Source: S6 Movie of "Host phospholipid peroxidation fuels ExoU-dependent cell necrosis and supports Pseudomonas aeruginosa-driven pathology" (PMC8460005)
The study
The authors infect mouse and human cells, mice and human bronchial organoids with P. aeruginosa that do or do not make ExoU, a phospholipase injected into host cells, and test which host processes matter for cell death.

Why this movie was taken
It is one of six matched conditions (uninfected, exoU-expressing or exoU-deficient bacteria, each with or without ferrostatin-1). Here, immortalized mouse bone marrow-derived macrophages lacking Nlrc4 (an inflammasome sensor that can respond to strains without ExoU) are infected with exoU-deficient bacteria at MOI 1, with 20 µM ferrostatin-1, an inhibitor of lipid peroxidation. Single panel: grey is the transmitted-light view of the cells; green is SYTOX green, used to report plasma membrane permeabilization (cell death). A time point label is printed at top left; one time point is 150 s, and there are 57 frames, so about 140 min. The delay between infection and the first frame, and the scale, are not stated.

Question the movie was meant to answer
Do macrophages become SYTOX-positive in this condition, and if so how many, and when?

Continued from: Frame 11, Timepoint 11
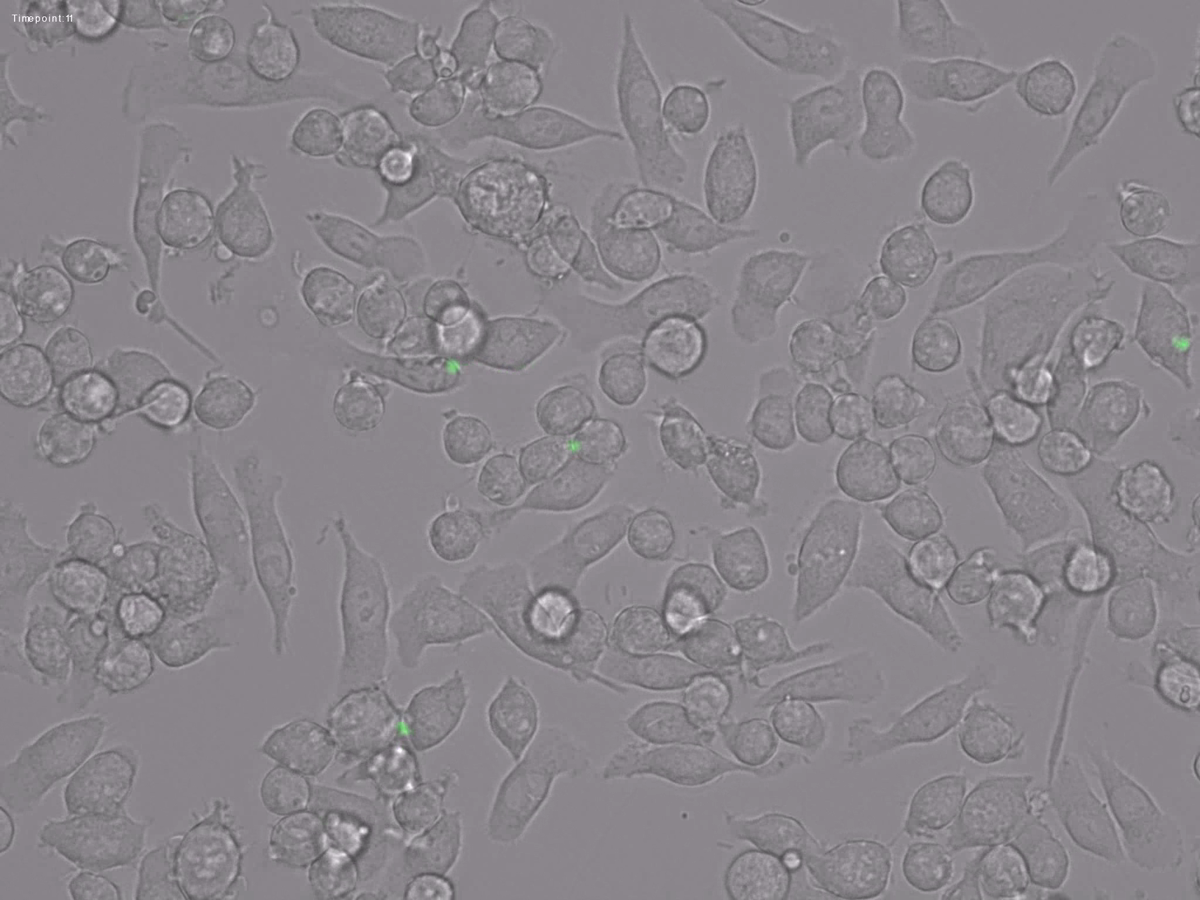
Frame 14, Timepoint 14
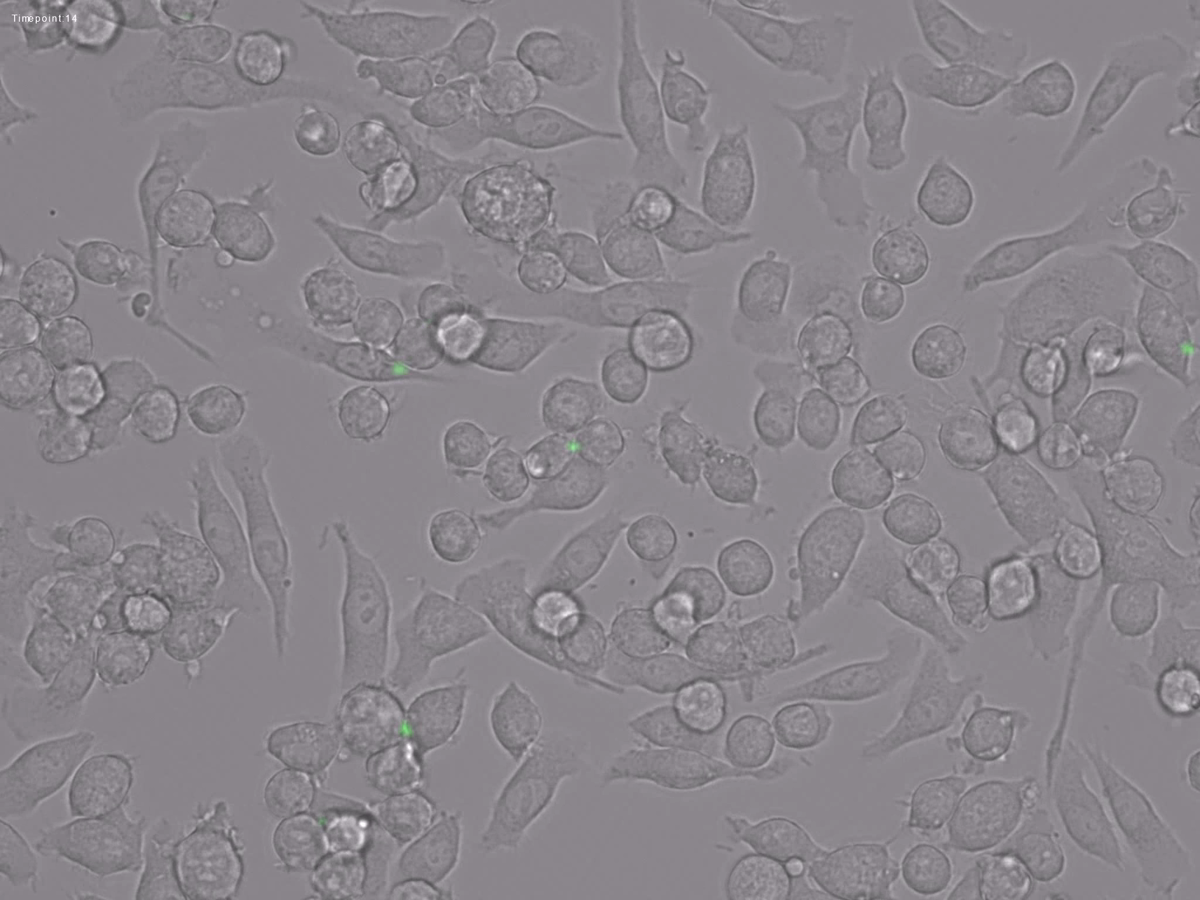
These macrophages still exclude SYTOX about 32 min into the recording: none gains a nucleus-sized signal. Two possible pre-death changes have eased. The candidate cell in the lower-left cluster loses most of its bright lobes and becomes smoother, keeping a bright patch at one margin, and the scalloped macrophage at the right flattens with a softer outline. Both fit transient ruffling or vacuole turnover better than progressive blebbing.

The spindle-shaped cell extends a thin, flat front away from its SYTOX-positive remnant, while a fine tail forms again behind it. The cell keeps migrating in the direction of that front and the remnant follows with it. It now overlies the rear of the body, which could mean uptake or attachment on top.

A faint, subnuclear SYTOX speck appears beside a refractile cell in the lower-left cluster. It is probably debris arriving or coming into focus, and I do not count it as a death.

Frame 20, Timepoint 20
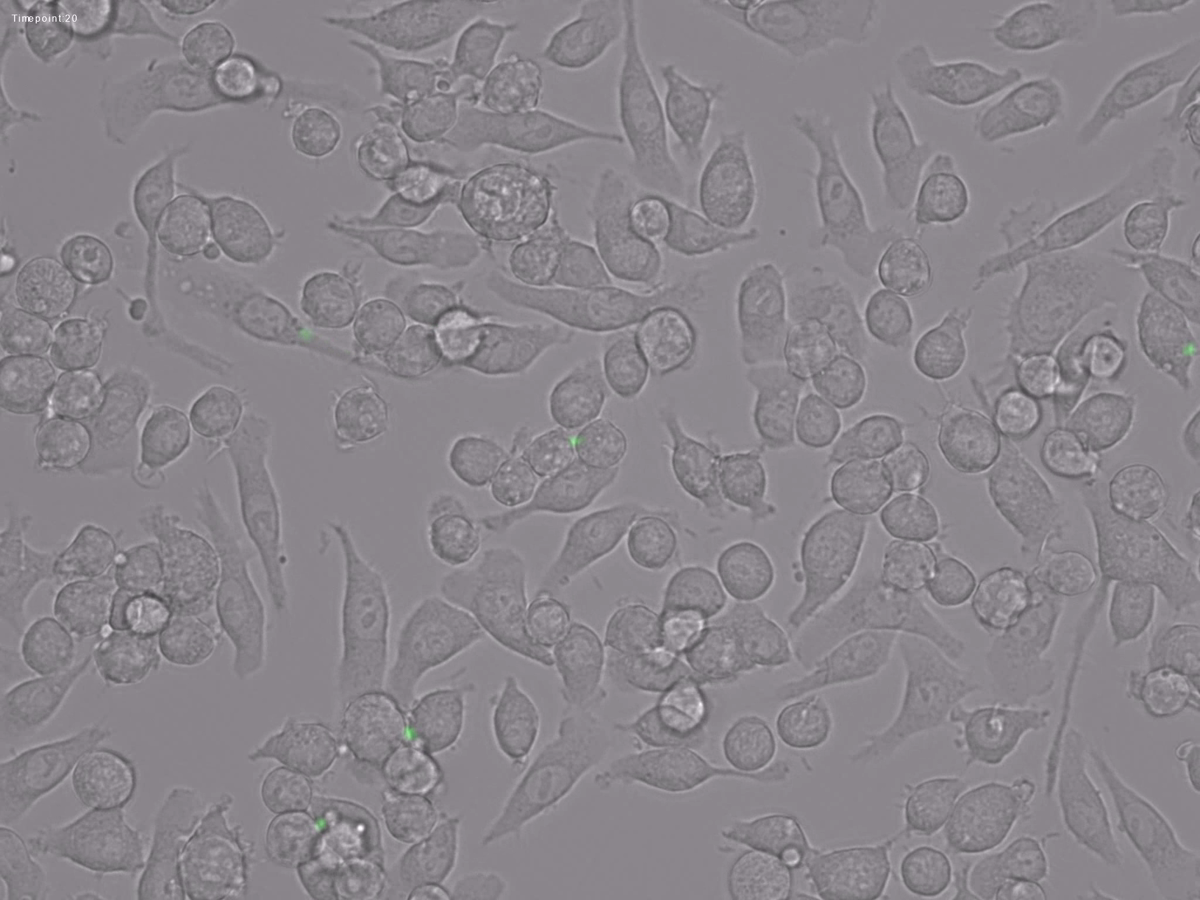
These macrophages still exclude SYTOX about 48 min into the recording, with no new nucleus-sized signal, so removing NLRC4 and ExoU with ferrostatin-1 present leaves no visible lytic death so far. At the right, one refractile macrophage squeezes against its neighbour, elongates and rounds up again, while another becomes jagged and stays scalloped. The first fits reversible contraction and adhesion turnover; the second could be ruffling or blebbing. The large granular cell gathers its coarse contents to one side, leaving a smoother rim, probably through vesicle or vacuole redistribution.

The spindle-shaped cell keeps migrating, trailing a long tail, and its SYTOX-positive remnant stays behind the main body. That remnant dims while the central one does not, perhaps through digestion after uptake, but defocus is also possible.

The SYTOX speck in the lower-left cluster has persisted and brightened, so it is not fleeting debris. It remains subnuclear beside the refractile cell and is not a counted death.

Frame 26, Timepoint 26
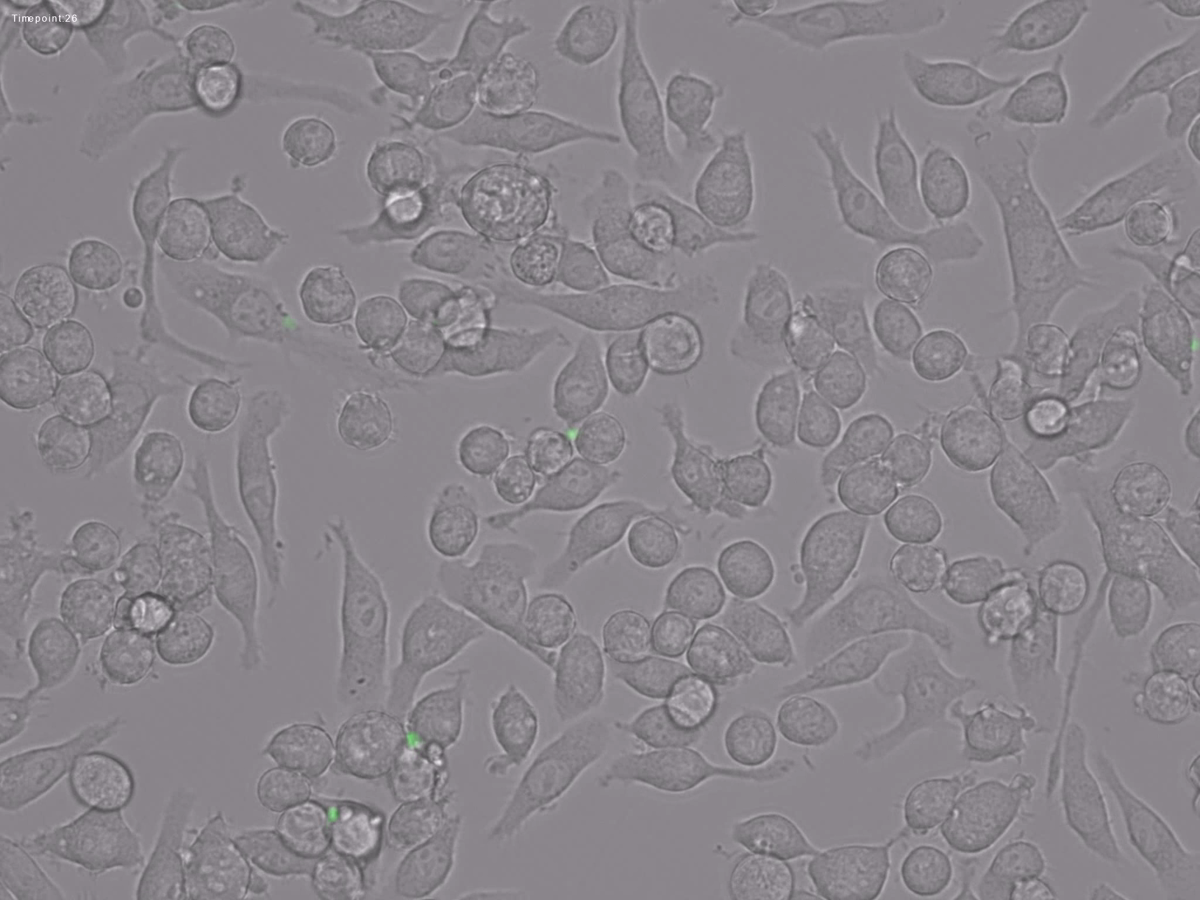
These macrophages still exclude SYTOX about 62 min into the recording, with no new nucleus-sized signal. The right-hand cluster again shows that refractility alone does not mark a dying cell: one bright, rounded macrophage elongates, rounds, then dims and spreads into a thin body, while its neighbour becomes compact and refractile and stays so. Just above, a flat macrophage quickly extends into a large, multi-pronged sheet and keeps that shape, which requires working actin and adhesions. The jagged cell below them remains heavily lobed without admitting dye, favouring sustained ruffling over terminal blebbing, though slow apoptosis remains possible.

Beneath the large granular cell, a neighbour becomes rounder with a coarse, mottled interior, probably from vesicles or vacuoles; bacterial uptake cannot be distinguished.

The lower-left SYTOX speck has enlarged and shifted against the refractile cell, but remains subnuclear. DNA-rich debris being carried or gathered is likelier than that cell's own nucleus filling. The migrating spindle-shaped cell still carries its dim remnant, leaving digestion unresolved.

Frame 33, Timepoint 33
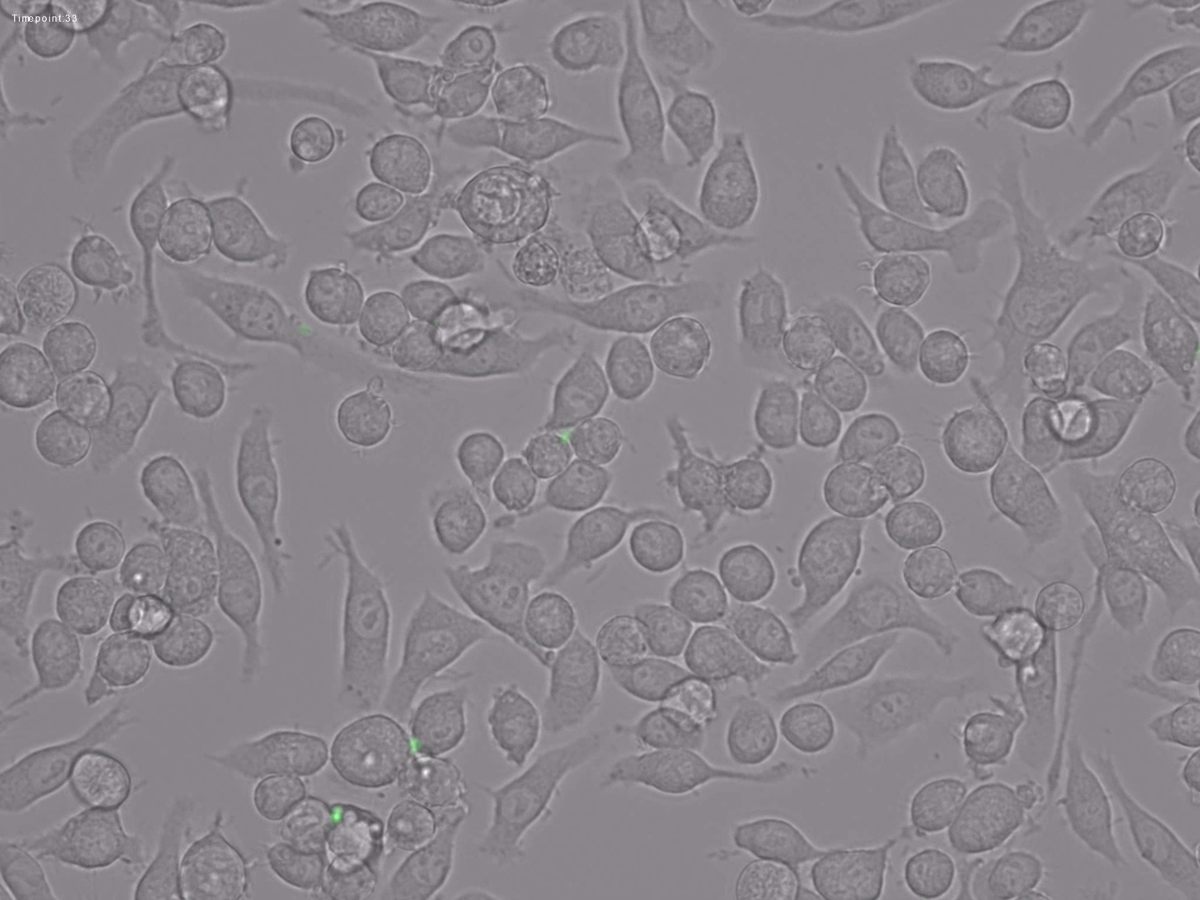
These macrophages still exclude SYTOX about 80 min into the recording, with no new nucleus-sized signal. Beside the large granular cell's mottled neighbour, however, a smooth macrophage is replaced by a pale, grainy, poorly bounded body. This could be early swelling before lysis, but spreading or cell overlap is also possible, so it is a candidate, not a counted death.

The large cell's coarse contents now lie inside a clear ring, probably a giant vacuole or engulfed body. The jagged macrophage at lower right becomes compact and less lobed, further favouring reversible ruffling. In the right-hand cluster, one refractile cell stays bright and develops inner creases while a flat neighbour curves around it. This may be early engulfment of an apoptotic cell or simple overlap. A similar creased, refractile cell in the left-hand cluster has kept that form since the start without admitting dye.

The spindle-shaped cell's remnant fades further and trails its body, and the central remnant weakens slightly. The SYTOX speck in the lower-left cluster brightens meanwhile, so the dye itself is not failing across the field. A change of depth or digestion could each explain the fading.

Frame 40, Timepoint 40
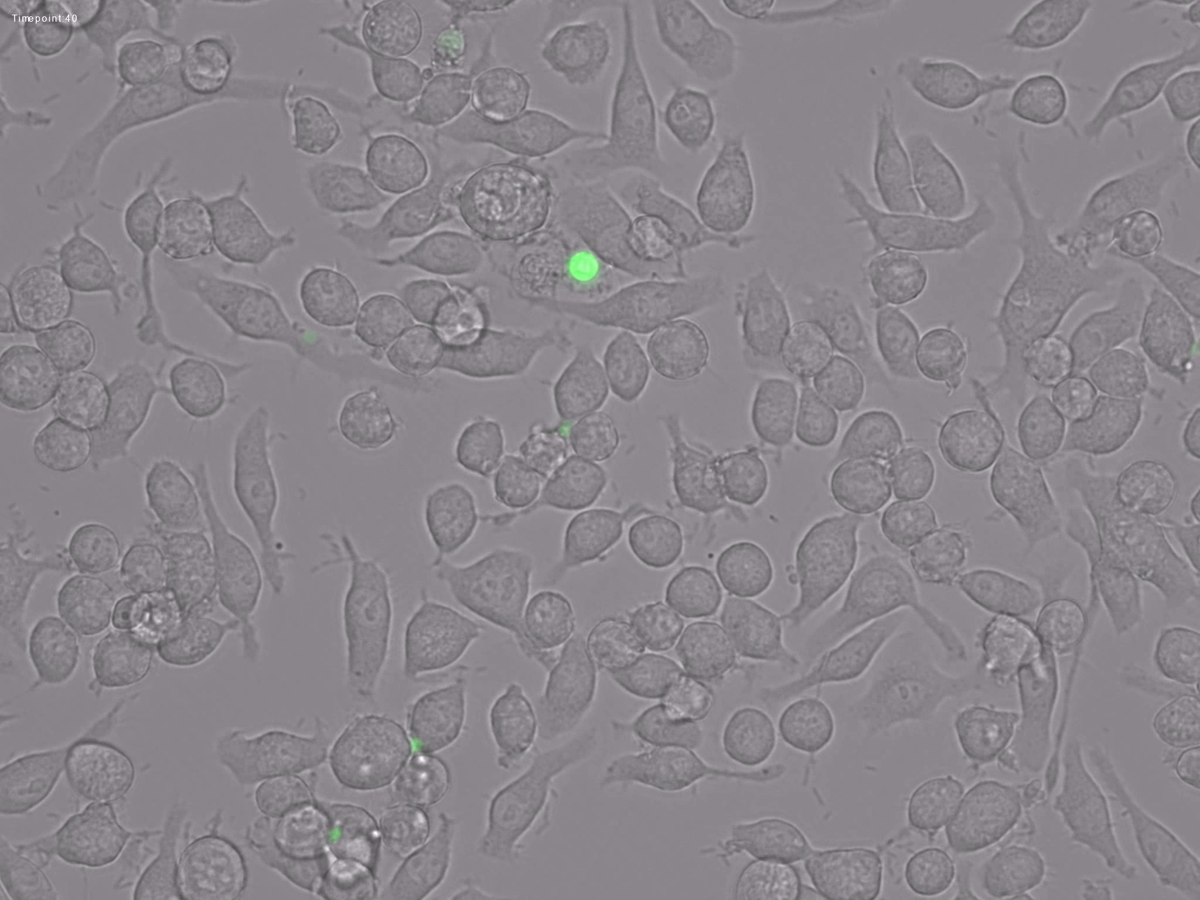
The macrophages produce their first clear death: the pale, grainy candidate beside the mottled cell loses its membrane barrier. SYTOX appears faintly over its nucleus about 82 min into the recording, one step after the last frame, and fills it brightly within roughly three further steps. The cell therefore lost internal contrast and a sharp border before visible dye entry, so the candidate is confirmed as early lysis, not spreading or overlap. Its smooth, round, unfragmented nucleus favours lytic death over late apoptosis. NLRC4, ExoU and probably ferroptosis are unlikely causes here; another inflammasome or background death remains possible.

Its mottled neighbour stays compact for most of the interval, then becomes similarly pale and poorly bounded without admitting dye, so it is the strongest next candidate. Local spread, shared bacteria or coincidence could explain the pairing.

Near the top, a cell that turned pale and grainy over the last two steps gains weak, patchy SYTOX, possibly early entry. In the left-hand cluster, the cell that has been shrunken and refractile since the start loses its bright rim and turns coarse, still without dye. Beneath the central remnant, a macrophage turns lobed but stays sealed. Nearly all others still exclude dye.

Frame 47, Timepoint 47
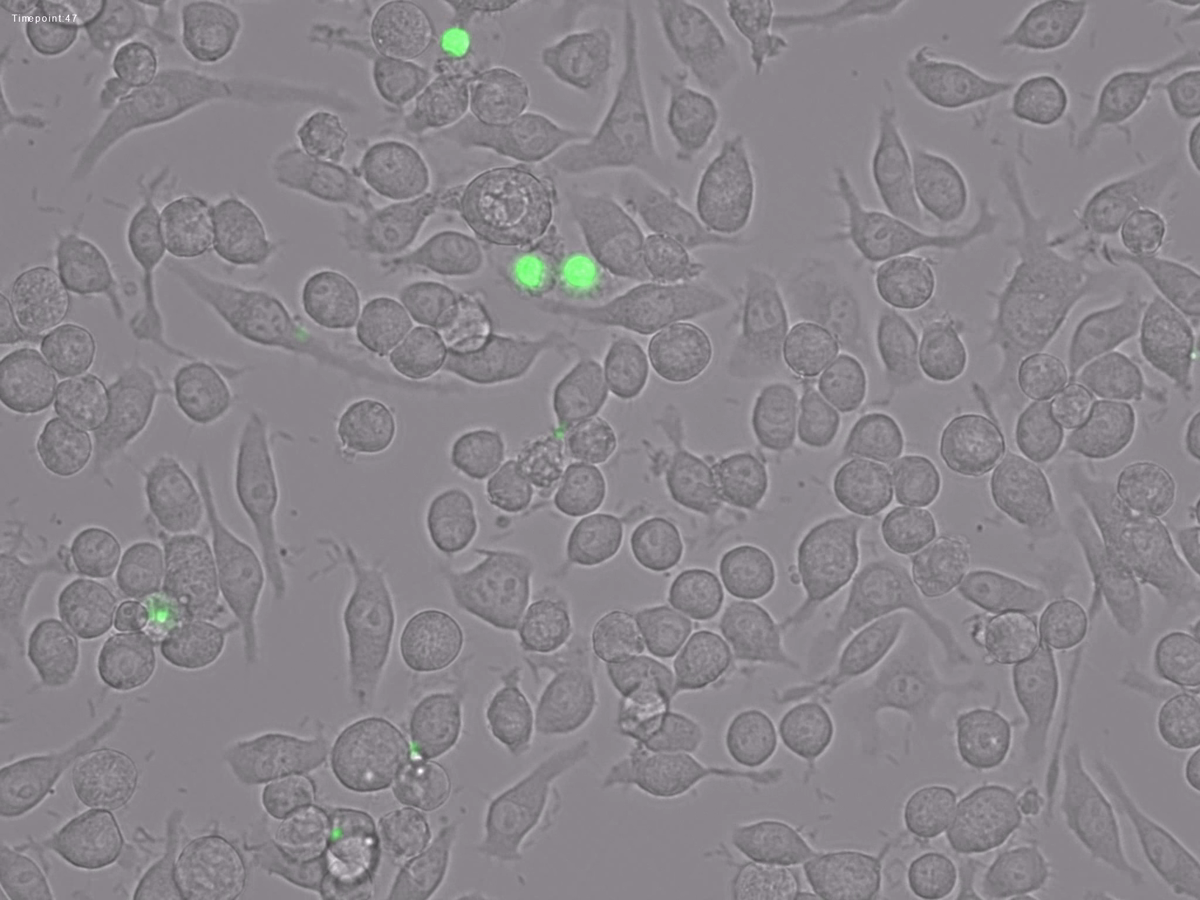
Two more macrophages lose their membrane barrier, making three clear deaths among well over a hundred cells, so this condition permits late, sparse lysis. The mottled candidate admits SYTOX about 100 min into the recording, roughly 18 min after its dead neighbour, and its nucleus fills brightly within about 5 min. The grainy cell near the top, already weakly stained, fills more slowly over about 12 min, confirming early entry. That could reflect fewer or smaller membrane lesions.

In the left-hand cluster, the long-refractile macrophage that had just turned coarse gains persistent SYTOX from about 102 min, first as bright clumps and then within a weaker, patchy signal that grows steadily. Its long shrunken phase followed by clumped, slow staining fits an apoptotic cell turning leaky (secondary necrosis) best; partial permeabilization or engulfed DNA could also contribute, so it is a probable fourth death.

The large granular cell beside the dead pair stays sealed, so contact with dying cells is not sufficient for lysis within this time. The isolated death near the top also needs no spread from that pair. The lobed macrophage beneath the central remnant still excludes dye.

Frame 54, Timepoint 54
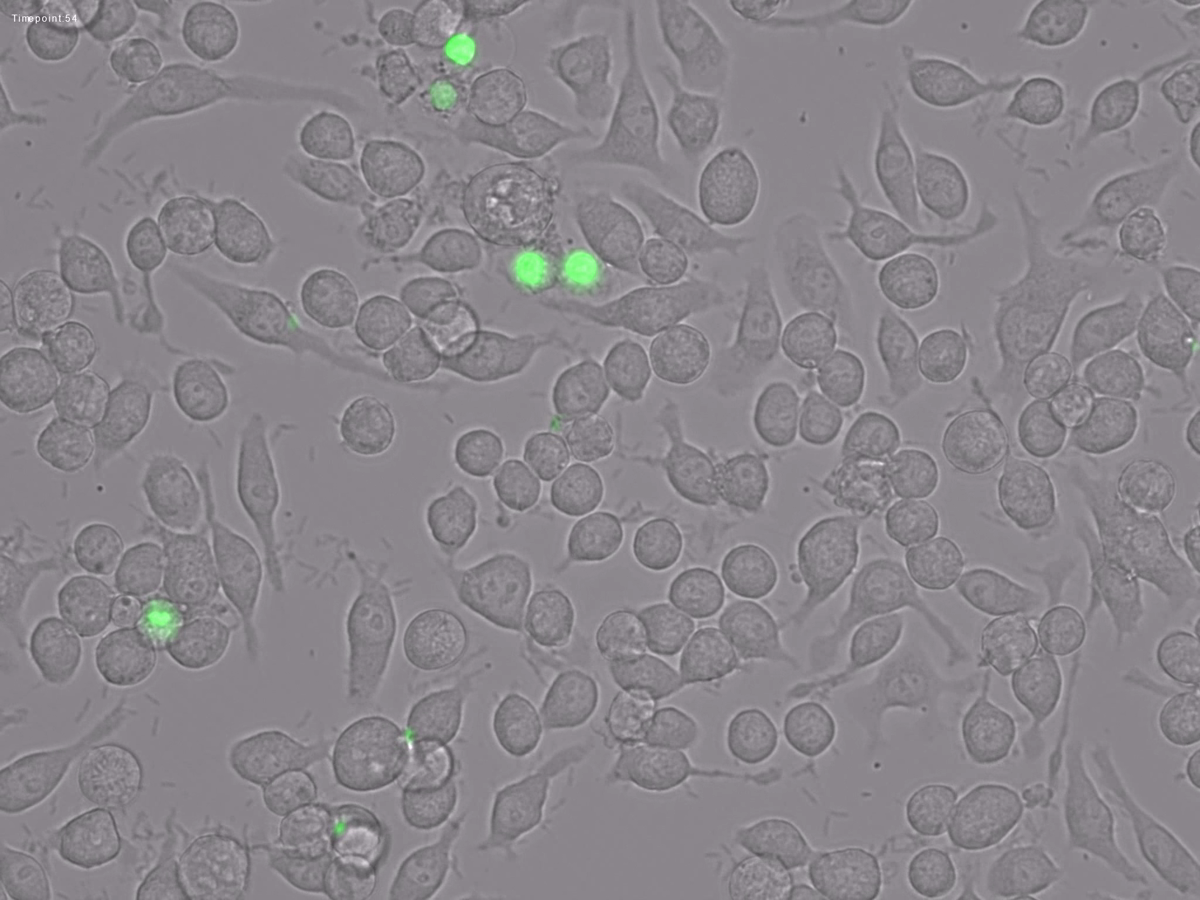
A fourth clear lysis begins beside the dead macrophage near the top: a neighbour turns coarse and pale from about 120 min, SYTOX appears faintly over it about 125 min in, and the signal strengthens over the next 7 to 8 min. Slow filling again suggests limited membrane leakage. With two adjacent pairs now, local bacterial load or a spreading signal becomes more plausible than coincidence, though neither is shown.

In the left-hand cluster, the probable death is now confirmed, making five: its clumps give way to a bright core within a weaker, granular signal across the shrunken body, favouring its own leaking DNA over engulfed debris. The dead pair stays filled, as expected for dye bound to DNA; this alone cannot say whether their membranes are still open.

The lobed macrophage beneath the central remnant becomes smooth within about 5 min, so its lobes were reversible, while another turns jagged in the right-hand cluster. The large granular cell grows paler with a thinner border but excludes dye, a possible next candidate. Many short rods now lie between cells, probably multiplying bacteria, yet most macrophages remain sealed.

